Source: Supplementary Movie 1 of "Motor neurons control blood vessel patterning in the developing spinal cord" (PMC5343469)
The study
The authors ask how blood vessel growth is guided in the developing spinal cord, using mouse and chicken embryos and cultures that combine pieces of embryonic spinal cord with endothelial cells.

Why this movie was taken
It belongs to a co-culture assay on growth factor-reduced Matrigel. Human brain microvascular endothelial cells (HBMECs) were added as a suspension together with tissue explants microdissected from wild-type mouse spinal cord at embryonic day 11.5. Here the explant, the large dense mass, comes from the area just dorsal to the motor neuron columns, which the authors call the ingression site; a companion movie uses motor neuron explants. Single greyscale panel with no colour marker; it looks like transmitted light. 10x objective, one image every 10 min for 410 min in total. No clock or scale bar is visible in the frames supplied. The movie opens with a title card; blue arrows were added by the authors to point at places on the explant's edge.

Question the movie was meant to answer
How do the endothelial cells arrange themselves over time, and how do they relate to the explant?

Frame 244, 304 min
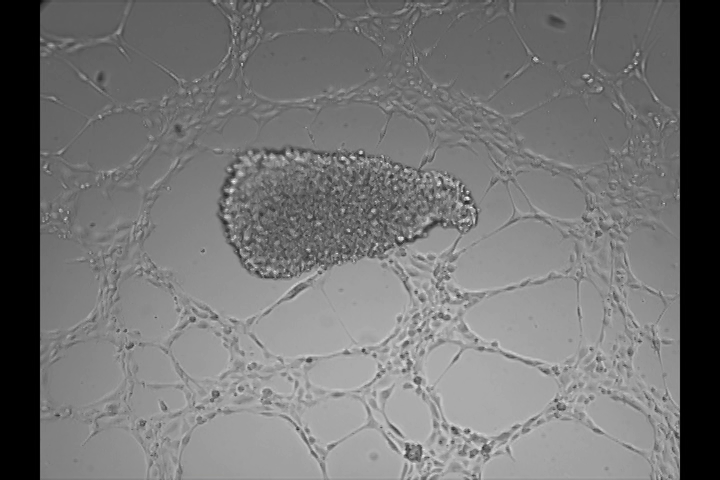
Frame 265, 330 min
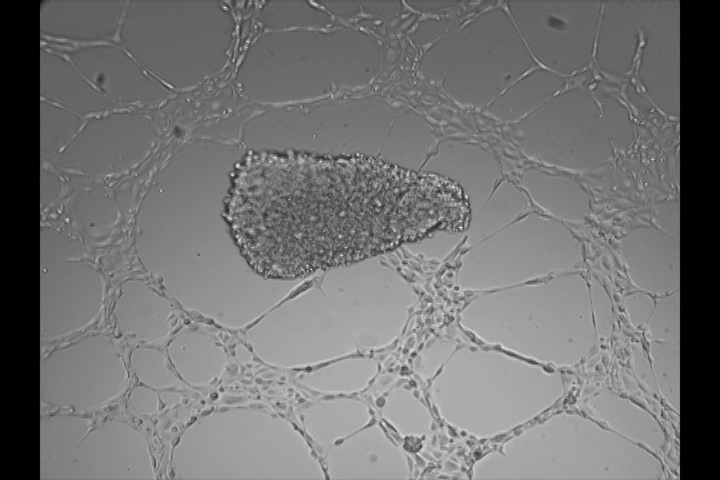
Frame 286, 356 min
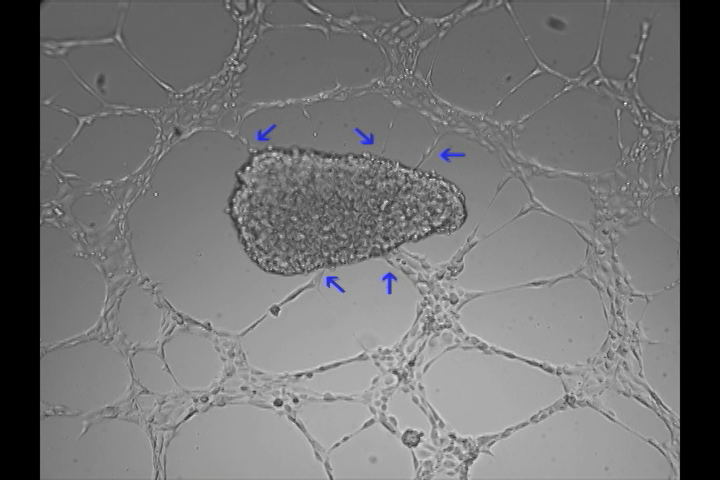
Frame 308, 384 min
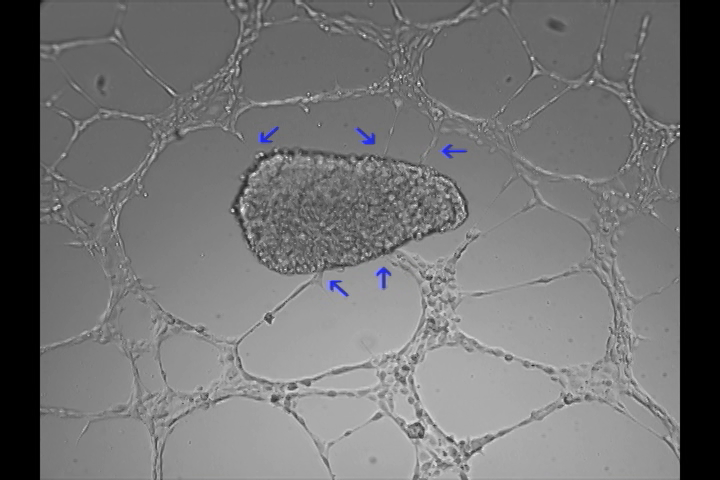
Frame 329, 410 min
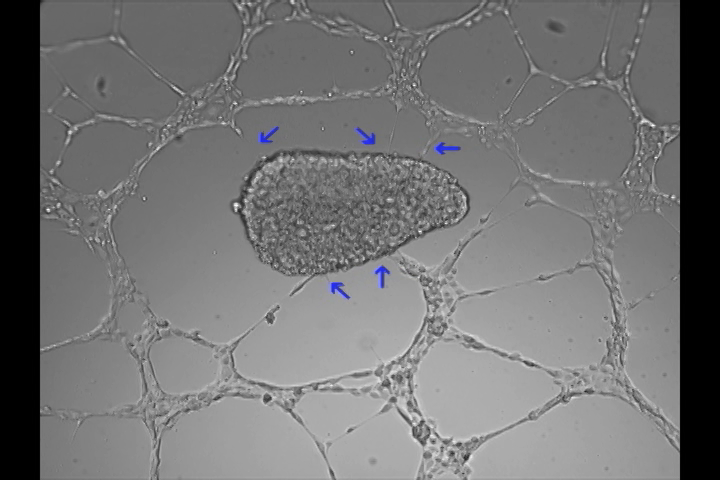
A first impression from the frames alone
The gap beside the explant grows while the mesh behind it closes. Seen: a sizeable open loop on the far side of the bordering cord shrinks from about 304 min, is small and angular by 339-374 min, and is essentially filled by cells at 410 min. Over the same period the explant-side gap enlarges and the shared cord bows outward. Inference: the gap may behave as the largest mesh in a coarsening network, growing at the expense of a smaller neighbour, because the explant excludes cells and seeds an oversized loop. This explains the moat geometrically, without a repellent signal, and predicts that the number and size of neighbouring loops set the rate of widening. A weak inhibitory cue pushing the cord outward would look similar.

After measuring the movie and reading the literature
Small cell-net holes close as big ones grow
Around a piece of embryonic spinal cord, the empty space widens while a small hole in the surrounding net of blood-vessel cells closes; away from the tissue most small holes shrink (16 of 20) and large ones grow (5 of 5), but small holes touching the tissue do not follow this rule, so whether the tissue also pushes cells away is untested.

Brain endothelial cells seeded on Matrigel round a piece of embryonic spinal cord draw into a net with open loops, leaving a cell-free moat beside the explant. Two things limit what follows: there is one explant per condition and no inert obstacle, so the cause of the moat cannot be tested; and loops touching the explant did not follow the rule found elsewhere.

Seen: the loop behind the left-hand cord falls from 1754 px at frame 244 to 0 at frame 329, round a still dust speck, while the blunt-end sector of the moat grows from 8623 to 16256 px. The printed times mislead: title cards fill 180 frames, and these 85 frames hold 20 image steps, over three hours.

"At the expense of" is weak. The cord had moved 28 px outward before the loop shrank. The loop's area is at most 23% of the gain. The explant edge retreats 18 px while the cord advances 30.5 px. Another neighbour grew. Cell-free area rises overall.

Coarsening was tested by counting each loop once from frame 244. Away from the ingression explant, 16 of 20 small loops shrank and 5 of 5 large ones grew. Away from the motor neuron explant, 10 of 11 small loops shrank but only 5 of 9 large ones grew. The size cuts were fitted to the same data. So small loops usually close in both movies; growth of large ones is clear in one. Number of sides had no significant effect, against the foam-type rule.

For the moat the evidence is split. None of 4 small explant-bordering loops shrank. The ingression moat's wall first moves several times faster than size predicts, then fits from frame 265; the motor neuron moat moves slower than the extrapolated rule. Pooled comparisons favour faster widening beside explants, but per-loop means do not reach significance (p=0.32 and 0.17). Geometry and a local cue both remain open; contractility is inferred.

Figure 4, Supplementary Figure 7 and the passages read give attachment counts, explant sizes and scratch closure, not loop dynamics. Coarsening is established: PMC6834294 reports larger holes growing faster on Matrigel, and PMC12074657 small endothelial lacunae closing and merging. What is new is only the setting beside an explant.

Verdict: a real observation, a new instance of known coarsening, with the moat's cause unresolved. Its use is a caution that a widening moat is not by itself evidence of repulsion.

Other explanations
1. A short-range inhibitory cue pushing the cord outward, as an added contributor (about 0.25). For: early excess speed of the blunt gap; 0 of 4 small explant-bordering loops shrank; gaps of 3000 px or more widen faster beside explants in pooled data, p=0.0002 and 0.04. Against: pooled points are repeated measures of few loops, and per-loop means give p=0.32 and 0.17; the main motor neuron gap, where the authors infer a cue, moves at 4-5 px against 8-12 predicted by extrapolation; tethers persist on the ingression explant. Untested: no blocking experiment in these movies.

2. Explant retraction alone. Seen, about 37% of the blunt-end widening; it cannot move the cord outward.

3. The gap takes area from this neighbour. Unlikely: the cord moved first, the loop's area is under a quarter of the gain, and another neighbour grew. General thinning frees more space: total cell-free area rose from 129117 to 169727 px.

4. Focus, drift or threshold. Rejected for this loop: fixed dust, visible cell edges, similar trend at most settings.

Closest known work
Nearest: PMC6834294 (opened by passages), Matrigel patterning reflects multicellular contractility. Same: holes in cell nets on Matrigel coarsen; larger holes grow faster, in a model and measured in A431 cells; thin cords break and holes merge; a minimum radius for growth is derived. Differs: no explant; size dependence measured in epithelial cells.

PMC12074657 (opened by passages), endothelial nets on Matrigel over 24 h: lacuna number falls and mean area rises because lacunae merge and smaller ones close. Differs: no explant.

What is left as new: the same pattern seen beside a spinal cord explant, in one movie per explant type, and the departure of explant-bordering loops from it.

PMC4293145 (opened, keyword search only, no matching passage): its abstract concerns VEGF-dependent vessel exclusion in embryos. PMC2562951, recalled as a possible earlier model, was not available.

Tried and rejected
Measurements against the reading: 4 of 20 small distant loops grew in the ingression movie, and 1 of 11 small grew and 4 of 9 large shrank in the motor neuron movie, three of the four within 400 px of the cut; explant-bordering loops show no size dependence in the ingression movie (rho -0.04, N=7, all tracks cut short); side number has no effect away from the explant (printout cut off in the third start frame).

Methods set aside: template matching of dust was too weak, so dust was judged by eye; automatic explant masks failed at first and were remade, the ingression mask including a neighbouring sheet until frame 274 and trimmed by position; pooled p-values were replaced by per-loop tests. The jump of the blunt gap after frame 304 is a merge with the upper gap in segmentation and was excluded in a check. Loops with very short tracks were left out of the counts in a check (5 and 2 from frame 244).

